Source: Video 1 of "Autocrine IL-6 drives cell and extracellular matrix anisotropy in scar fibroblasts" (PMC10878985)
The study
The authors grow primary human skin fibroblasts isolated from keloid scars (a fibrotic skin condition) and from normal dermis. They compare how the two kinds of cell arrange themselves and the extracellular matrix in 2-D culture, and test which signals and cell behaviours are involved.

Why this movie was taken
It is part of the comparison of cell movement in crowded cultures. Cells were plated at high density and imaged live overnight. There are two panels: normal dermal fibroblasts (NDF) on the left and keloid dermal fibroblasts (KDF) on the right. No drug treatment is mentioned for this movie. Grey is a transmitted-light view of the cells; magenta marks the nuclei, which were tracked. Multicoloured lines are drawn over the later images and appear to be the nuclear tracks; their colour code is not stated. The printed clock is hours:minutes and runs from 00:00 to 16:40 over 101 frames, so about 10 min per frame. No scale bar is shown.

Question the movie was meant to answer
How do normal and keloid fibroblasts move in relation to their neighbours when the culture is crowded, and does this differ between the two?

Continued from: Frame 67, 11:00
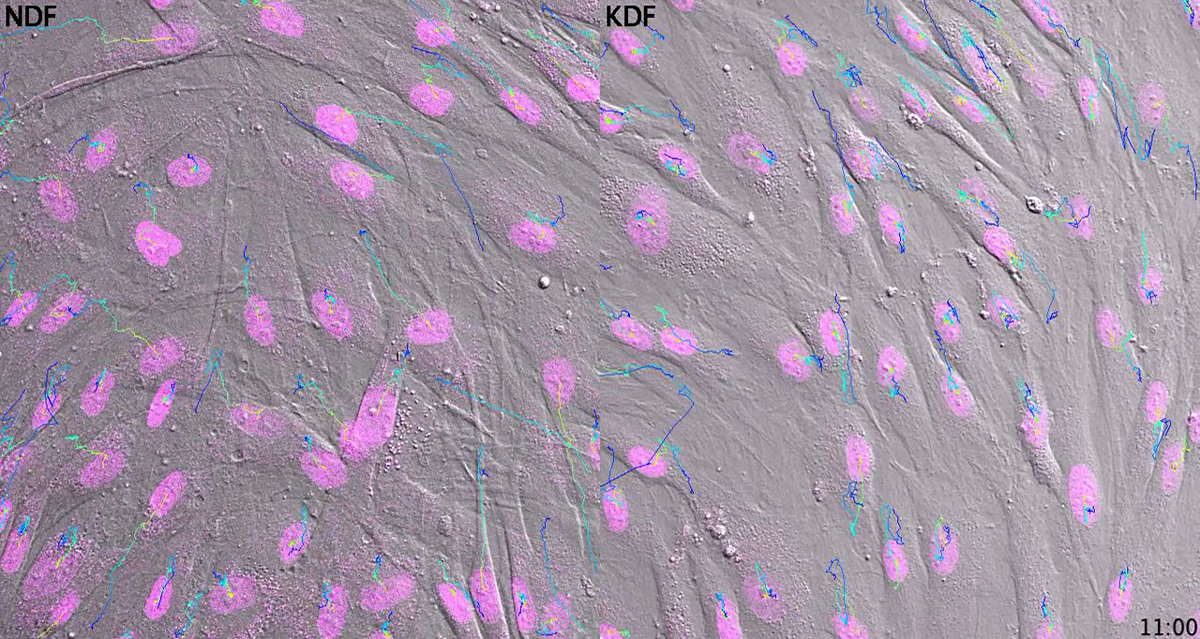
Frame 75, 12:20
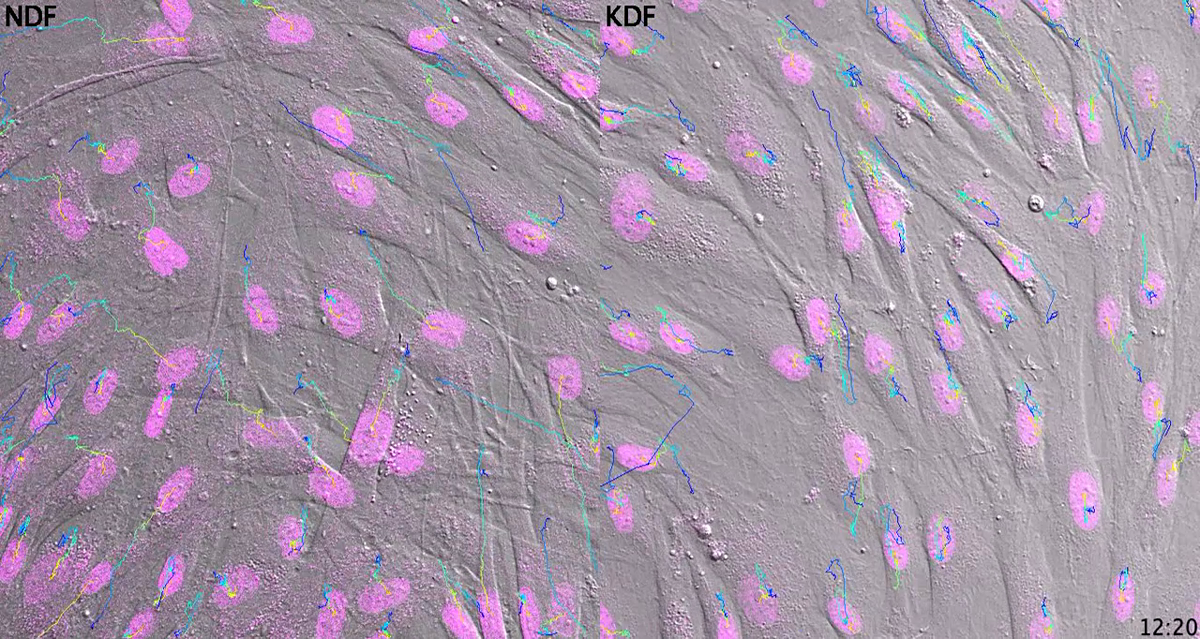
Normal fibroblasts have now completed a full crossing of one another. The small nucleus overlapping the large one merges into its outline by about 11:20, leaving only a brighter band where the two signals add. It begins to emerge on the opposite side at 11:50 and lies clear there by 12:20, while the large one shifts by about a third of its length. Its track stops within the overlap, so identity is inferred, but the order and direction fit one cell passing beneath or over another. Contact therefore did not make it turn back, and the stacked position gave passage rather than a lasting layer. Nearby, another nucleus closes on a slender neighbour until they abut.

Two keloid cells are also being forced together. In the steep region, one nucleus slides down about a length and by 12:10 partly overlaps the next in a thickened, raised body, probably two cells stacking or squeezed together along a shared axis. Near the top, another nucleus descends about a length to sit beside a nearly stationary neighbour. Layering can thus occur in both cultures, but completed crossings have been seen mainly among normal cells, whose tracks also stay about twice as persistent.

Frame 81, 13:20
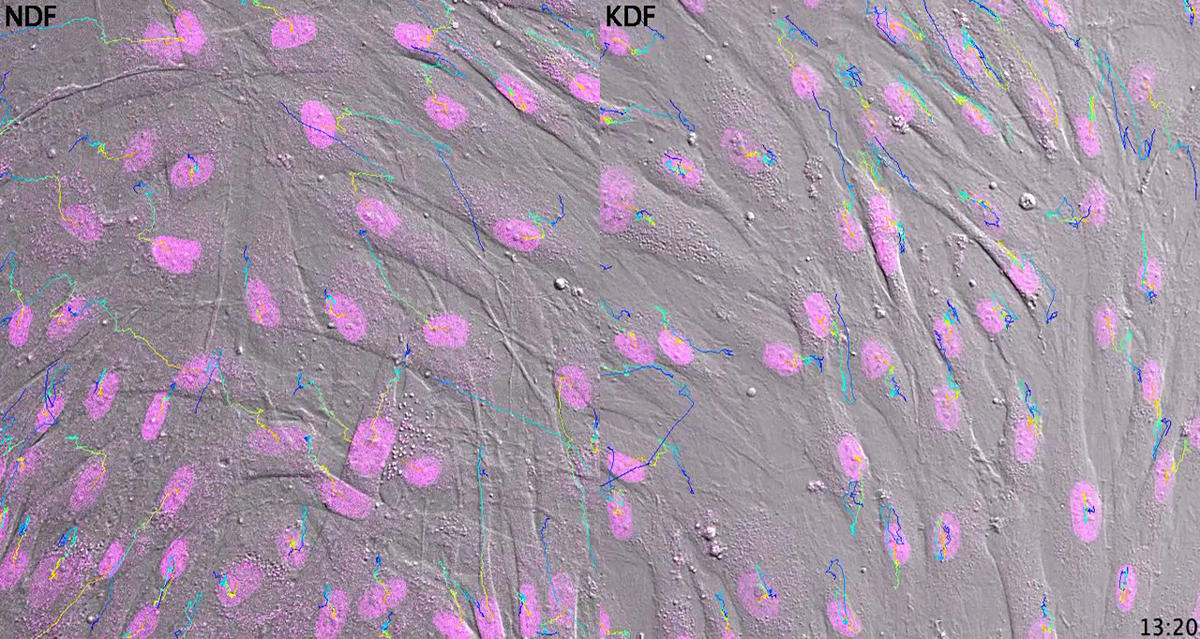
Normal fibroblasts keep resolving contacts by sliding past. The nucleus that had abutted a slender neighbour continues on roughly its earlier heading, about half a length across the neighbour's tip, and a clear gap opens while the neighbour barely moves. The small nucleus that emerged from the earlier overlap also draws away from the large one, strengthening the case for a completed crossing. Above the arcing bundle, a nucleus moves down onto a fainter one and partly overlaps it, so another stack is probably forming. A further normal nucleus turns and travels over half a length along an oblique ridge, suggesting that it has joined a local guidance axis.

The overlapping steep-region keloid pair first closes up until, at about 12:40, both nuclei fit within an outline barely longer than one, so keloid cells too can stack. The joint outline then lengthens to well over one and a half times that by 13:20 and shifts down within a sharply raised body, probably squeezed by contraction or by neighbours; two separate nuclei cannot yet be resolved. Near the top, two close nuclei move oppositely, one up and one down. This shows that layering is possible in keloid cells, but it is one pair, confined to their shared axis.

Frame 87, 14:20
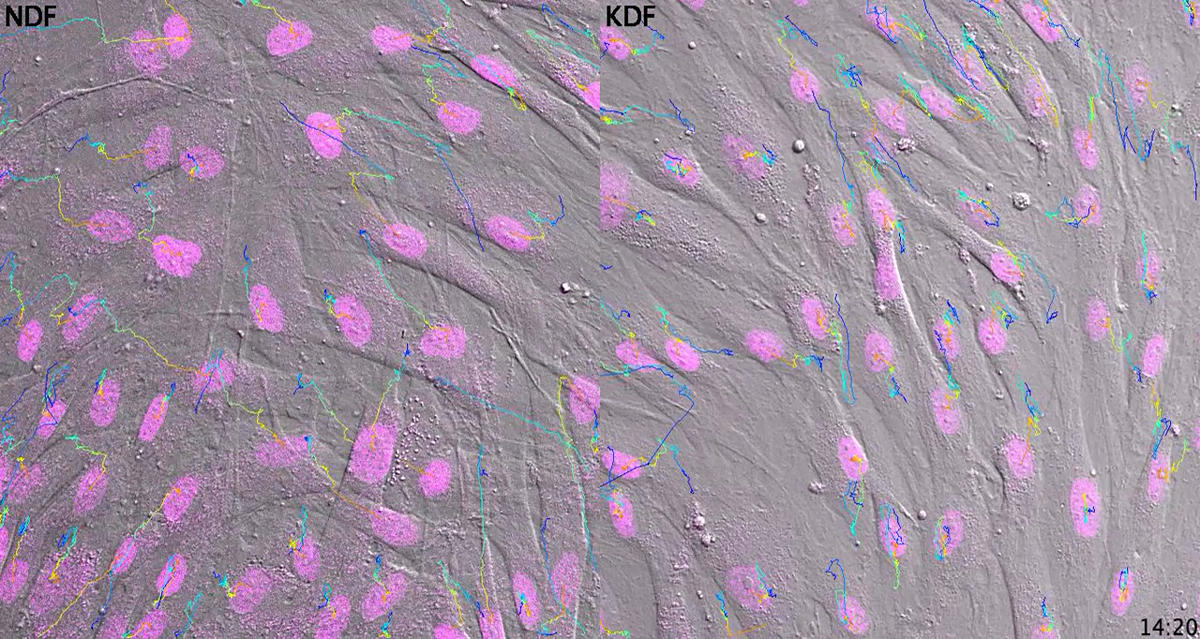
The long keloid overlap is resolving into two nuclei, confirming that two cells had been stacked. Their joint outline stretches to more than twice one nuclear length by 13:50 and splits at about 14:00, leaving one nucleus above a long, tapered one on the same steep axis. Whether they exchanged order is unclear because their outlines had merged. The adjoining raised body now looks lower, probably as contraction relaxes. A nearby compressed cell does something similar: its nucleus backs up its oblique axis by about half a length and broadens as its body flattens, as expected if tension falls and it respreads.

Normal fibroblasts continue to pass one another. One nucleus slides diagonally by the end of the large one, slowly at first and faster after about 13:40, gaining about a length while the large one barely moves. The suspected stack above the bundle has not deepened; its fainter nucleus draws partly clear. Another cell moves over half a length along the oblique ridge, strengthening the case for guidance there. Keloid layering thus proves reversible too. What separates the cultures is persistence: normal nuclei have kept about half of their path as net displacement, keloid nuclei about a quarter.

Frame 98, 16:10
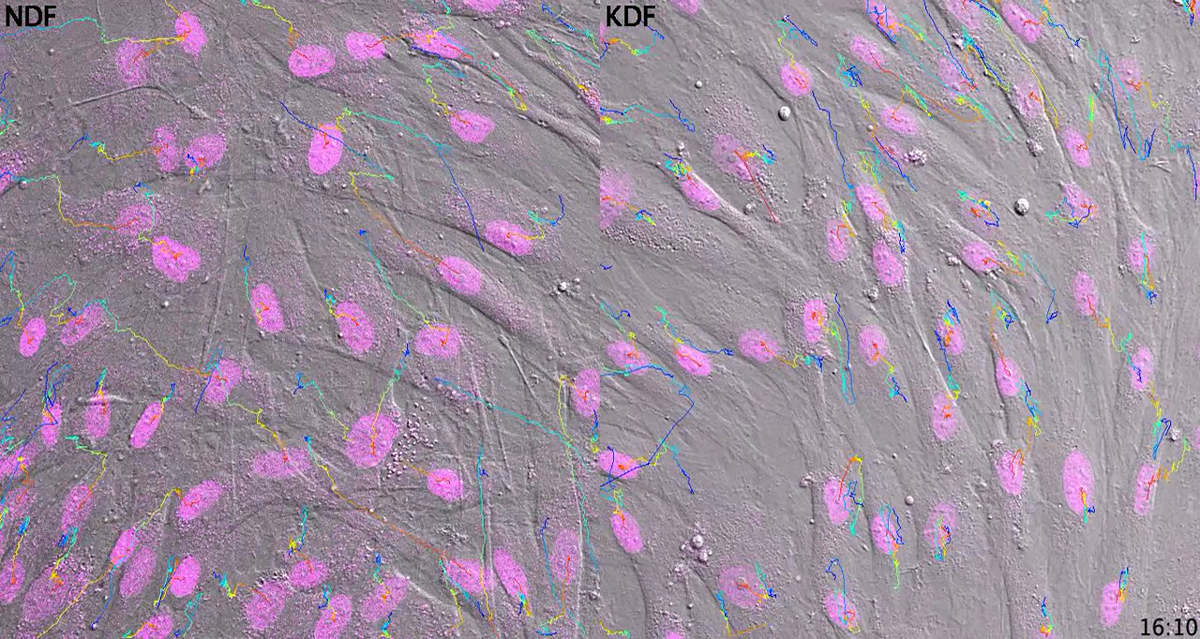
Fibroblasts in both cultures are still travelling along local axes and passing neighbours. The normal cell that slid by the large nucleus keeps its heading for nearly two more lengths until its nucleus abuts another moving toward it; whether they pass or stop isn't yet visible. Another normal nucleus advances over a length down the oblique ridge, while one on the upper bundle backs up by about one and a half lengths, so guidance still leaves direction reversible.

The large normal nucleus stays almost rectangular until about 15:30, then rounds by 16:10 as a taut straight edge beside it fades. Probably a tense cell border or actin bundle had been flattening its side and then relaxed.

Among keloid cells, the middle nucleus of the steep file, which had gone down, then up, now descends again by about a length, and another oblique nucleus does likewise, so shuttling continues. A nucleus near the top climbs well over a length past a nearly stationary neighbour. The formerly stacked pair is clearly separated, and its tapered lower nucleus broadens, supporting temporary squeezing. Elsewhere, a keloid cell narrows and thickens as its nucleus elongates, probably contracting. Repeated reversal on one track, not immobility, keeps keloid cells close to where they began.

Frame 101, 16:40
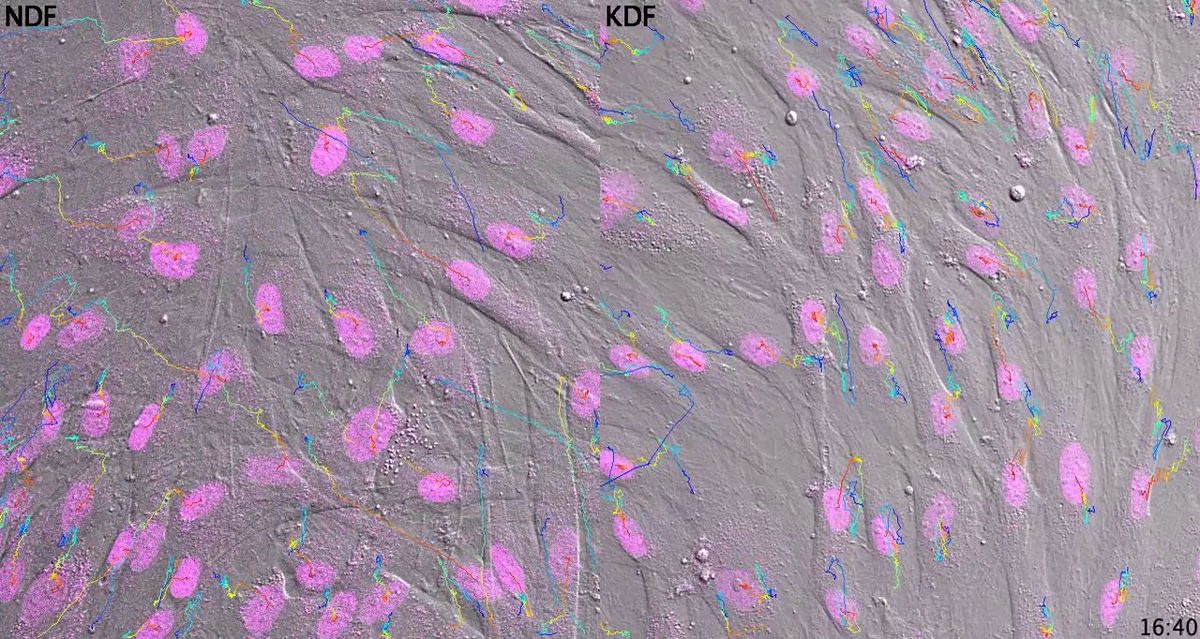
The crossing normal cell slows sharply at its encounter. Its nucleus gains only about a quarter of a length and now presses against the oncoming one, which barely moves. Neither turns back, so they may be beginning to slide past each other or simply stalling; the movie ends before this is settled. Elsewhere, a faint normal nucleus slides about a third of a length, probably in a partly layered cell.

The contracting keloid cell moves over half a nuclear length along its axis, mostly after 16:10, while its body stays raised and its nucleus narrow. Actomyosin is therefore probably pulling the nucleus forward as well as squeezing it.

Overnight, cells in both cultures pass, stack, separate and reverse, but not equally. Nuclei that stay in view keep about half of their path as net displacement in the normal culture and about a quarter in the keloid culture, although keloid paths are no shorter. Between successive two-hour steps, keloid nuclei turn back in over a third of cases, against under a fifth for normal ones, and they leave the local nuclear axis less often. Clear crossings are also mainly normal. Keloid cells thus behave more like a monolayer confined to tracks, though one field each cannot separate cell type from starting alignment.

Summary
Dermal fibroblasts crawl by coupling actin protrusion and rear contraction to adhesions, while neighbours and matrix bias their path. At 00:00 both crowded sheets already contain local alignment, and most nuclei then move slowly. One keloid cell pauses between two neighbours at about 00:40–01:00 and turns. By 02:40 cells in both cultures travel both ways along shared axes, so alignment supplies an axis without fixing a heading. From about 04:00 keloid nuclei are measurably less persistent. A keloid file streams down at about 04:00, stalls by 05:00 and reverses by 07:20; its middle cell descends again by 16:10. Keloid neighbours exchange order along their axis by 06:20 and again by 11:00. A normal cell emerges from an overlap and crosses a neighbour's end by 05:00, and another passes beneath or over a large cell between 10:50 and 12:20. One keloid pair stacks from 12:10, fully at about 12:40, and splits at about 14:00. Cells intermittently narrow, thicken and respread, probably as contraction or crowding changes. One normal cell follows a long diagonal before slowing at an unresolved encounter between 16:10 and 16:40.

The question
The movie answers partly. In both cultures contact often permits passage, and layering is temporary; no single response is unique to either. The balance differs. Normal nuclei keep about half of their path as net displacement and keloid nuclei about a quarter, although keloid paths are no shorter. Keloid nuclei reverse between successive two-hour steps in over a third of cases, against under a fifth for normal nuclei, and stray more than 45° from the local nuclear axis in about 17% of two-hour moves, against 31%. The difference is detectable by 04:00, remains after sheet drift is removed, and is accompanied by more obvious crossings among normal cells (05:00; 10:50–12:20) than among keloid cells (one pair, 12:10–14:00). So crowded keloid cells mostly shuttle beside their neighbours, while normal cells more often carry on over or under them. With one field each, a more ordered keloid starting pattern, donor, density and matrix remain alternative explanations; the link between less crossing and lower persistence is an inference.

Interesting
1. Keloid cells reverse while keeping their axis, including the file (04:00–07:20 and again by 16:10). Front-rear polarity may switch faster than the guiding track changes, perhaps because contact ahead blocks passage. I am confident of the reversals, not their cause. Imaging actin and fibronectin together, then replating cells on decellularized matrix, would separate matrix from neighbour guidance.

2. Nuclei narrow as bodies thicken and broaden as cells flatten (keloid, 12:10–16:10 and 16:10–16:40). Contraction or neighbour pressure could deform them. I am fairly sure of the association. Myosin reporters, three-dimensional imaging and brief blebbistatin treatment would test the cause.

3. The same broad normal cell with a large nucleus takes part in two overlaps: one nucleus emerges from beside it by 04:00, another passes across it at 10:50–12:20. Its own nucleus slides more than one length overnight, so it is not a fixed obstacle. Broad, flat cells may be the easiest to cross. The events are clear; the explanation is a guess. Confocal stacks with membrane labels, comparing crossing rates over flat and thick cells in both cultures, would test it.

